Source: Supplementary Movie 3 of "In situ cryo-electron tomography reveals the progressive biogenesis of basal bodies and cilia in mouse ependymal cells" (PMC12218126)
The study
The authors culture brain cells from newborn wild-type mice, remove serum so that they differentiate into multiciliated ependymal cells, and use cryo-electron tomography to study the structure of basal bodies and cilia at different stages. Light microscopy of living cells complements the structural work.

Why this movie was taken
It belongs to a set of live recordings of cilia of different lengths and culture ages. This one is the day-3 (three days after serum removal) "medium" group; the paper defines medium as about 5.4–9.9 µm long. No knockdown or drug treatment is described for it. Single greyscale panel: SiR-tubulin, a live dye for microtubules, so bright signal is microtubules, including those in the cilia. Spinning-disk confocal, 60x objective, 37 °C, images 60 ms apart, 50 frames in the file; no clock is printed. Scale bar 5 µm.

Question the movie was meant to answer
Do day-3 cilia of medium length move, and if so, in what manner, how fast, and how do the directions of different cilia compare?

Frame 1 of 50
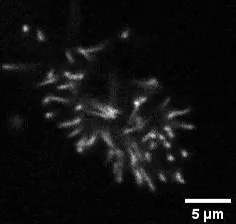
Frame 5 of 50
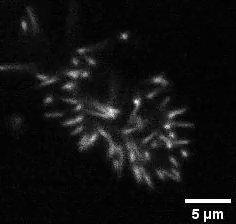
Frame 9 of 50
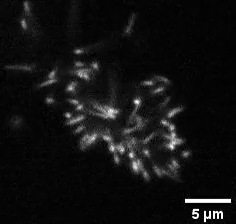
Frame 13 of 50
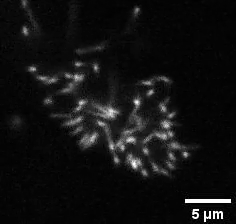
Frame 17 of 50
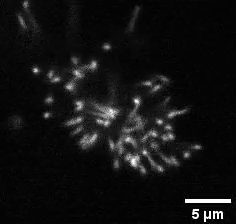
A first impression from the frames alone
Two neighbouring groups of cilia switch repeatedly between in-phase and antiphase beating across a narrow border. Seen: in frames 1-5 both groups reach outward in the same images. In frames 13-26 they do so in opposite images: lower-left is out in 15, 19, 21, 23 and 25, while the lower edge fans out in 16, 20, 22, 24 and 26. By frames 34 and 36 both are out together again, and in 44-50 they oppose each other again. Within each group, neighbours mostly move together. Inference: the tuft may hold small phase domains rather than independent cilia or one metachronal wave. The switches are unevenly spaced (about frames 6-8, 27-32 and 38-39), which could mean plateaus of near-locking broken by slips. Sampling near two images per cycle makes any phase look binary, so gradual drift could look like plateaus. The notes describe each slip but not this relation between the groups.

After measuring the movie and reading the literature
Slow camera can explain cilia groups' apparent switching
Two neighbouring groups of cilia on one cell seem to alternate between beating together and beating in opposition, but two steady beats with one unchanging delay, filmed about twice per beat, would give nearly the same pictures.

The decisive test, filming this tuft several times faster, cannot be done with the file. What follows concerns one border in one cell over three seconds.

The cilia beat so near half the camera rate that the tuft shows two alternating poses. The first reader saw the lower-left flank and the lower edge extended sometimes in the same frame and sometimes in opposite frames. That is correct. The flank swaps its frame parity once, at frame 28.7, and the edge twice, at 7.9 and 39.6. They agree in frames 1-7 and 29-39 and oppose each other otherwise. Coherence is good in the flank (four of four tips within three frames) and looser in the edge, where second swaps spread over eight frames and one border cilium goes its own way.

That the groups switch between in-phase and antiphase does not follow. With two pictures per beat, each group reveals only out or in, and that sign turns over slowly as the beat slides against the camera. A constant delay that is neither zero nor half a cycle must then appear as alternating agreement and opposition. Two steady oscillators with a fitted delay of about a third of a cycle match 50 of 50 frames in two of six simulated settings, and miss one of 100 readings in the rest. Cilium by cilium, 28 of 32 pairs across the border fit a fixed delay with at most two misses; all four failures involve one cilium. Randomly timed slips would pass for a fixed delay in 13% of trials, and unequal frequencies in 25%, so the match is informative but not conclusive.

Several measurements point the other way. Flank brightness dips around frames 8 and 21-25. Best-fit offsets differ between edge cilia (0.19-0.27 Hz), and the flank alone allows 0.025-0.317 Hz. Phase tracks from separated regions show no locking beyond chance. Steady beating fits only 12% of strong-spot pairs elsewhere in the tuft. So switching is unnecessary for these two groups; a constant delay is not proven, and slow drift or occasional slips remain possible.

What is seen is a step in apparent phase over about 3 µm. Its cause is untested: the groups point in different directions, and no cell outline is visible.

The source paper's Fig. 5d labels this cell 8.3 Hz, exactly two frames per cycle, and the text says medium cilia beat in different directions; neither treats phase. Undersampling errors in ependymal cilia are known, as is local coordination without global synchrony. True switching was shown at 1000 frames per second in Chlamydomonas.

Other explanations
(a) Steady but slightly unequal frequencies (linear drift of lag): a variant of the same answer, about 30% within the 80%. For: LL allows 0.025-0.317 Hz against 0.250-0.275 for LE, the side of 8.33 Hz is unknown, and LE cilia differ in best offset. Against: random unequal pairs fit a fixed lag only 25% of the time. Freeing the two frequencies did not improve any of the 32 fits.
(b) Real plateaus with slips or mode switches: about 12%. For: LL amplitude dips, fast LL crossing, LEb, and the unsteady rest of the tuft. Against: no group swap is left unexplained; random slips would look like a fixed lag in only 13% of trials; swap times over the tuft are not strongly clustered (13-26 per 5 frames).
(c) Decoding or duplicated-frame artefact: rejected; swaps differ by place, no repeats.
(d) Two different cells: untestable, no cell outline; left open.
(e) 'Out' is a different stroke stage in the two groups, which point in different directions: plausible and untested; the lag need not be mechanical.

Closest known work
Nearest: PMC9178357 (opened), mouse ependymal and airway cilia down-sampled from >600 fps; ependymal frequency is wrong at 30 and 60 fps; advises at least 150 fps or 3-4 times the beat. Same: undersampling misleads in ependymal cilia. Differs: frequency, not relative phase. Left as new: only the worked example that a fixed lag looks like in-phase/antiphase switching.
PMC9940908 (opened): zebrafish nose and ependyma, frequency patches, cilia of one cell beat at similar frequency, local metachronal phase. Same: local coherence without global synchrony. Differs: tissue scale, phase measured directly.
PMC7616080 (opened): Chlamydomonas ptx1 really switches between in-phase and antiphase, shown at 1000 fps with a waveform and frequency change. Differs: no such evidence here.
PMC6097603 (search result only): phase defects in chains of model cilia.

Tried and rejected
1) Canonical correlation of two-component phase tracks first suggested tight locking (0.97/0.89); with separated boxes it fell to 0.80/0.34, no better than random oscillators (P=0.64). Withdrawn: it went against shared phase tracks. 2) Unwrapped principal-component phase: its plateaus can follow from unequal component sizes; in a check the residual relative phase ranged from -0.33 to +0.30 cycle, which does not support a constant lag, although the method is unreliable. 3) Angular kymograph: mixed flank pixels at 114-144 degrees. 4) Whether the beat is above or below 8.33 Hz: not resolvable, strokes nearly reciprocal. 5) Slip counts in Movies 4 and 5: descriptive only. 6) First statement that all tips within a group swap within three frames: corrected, LE second swaps spread over 8 frames.

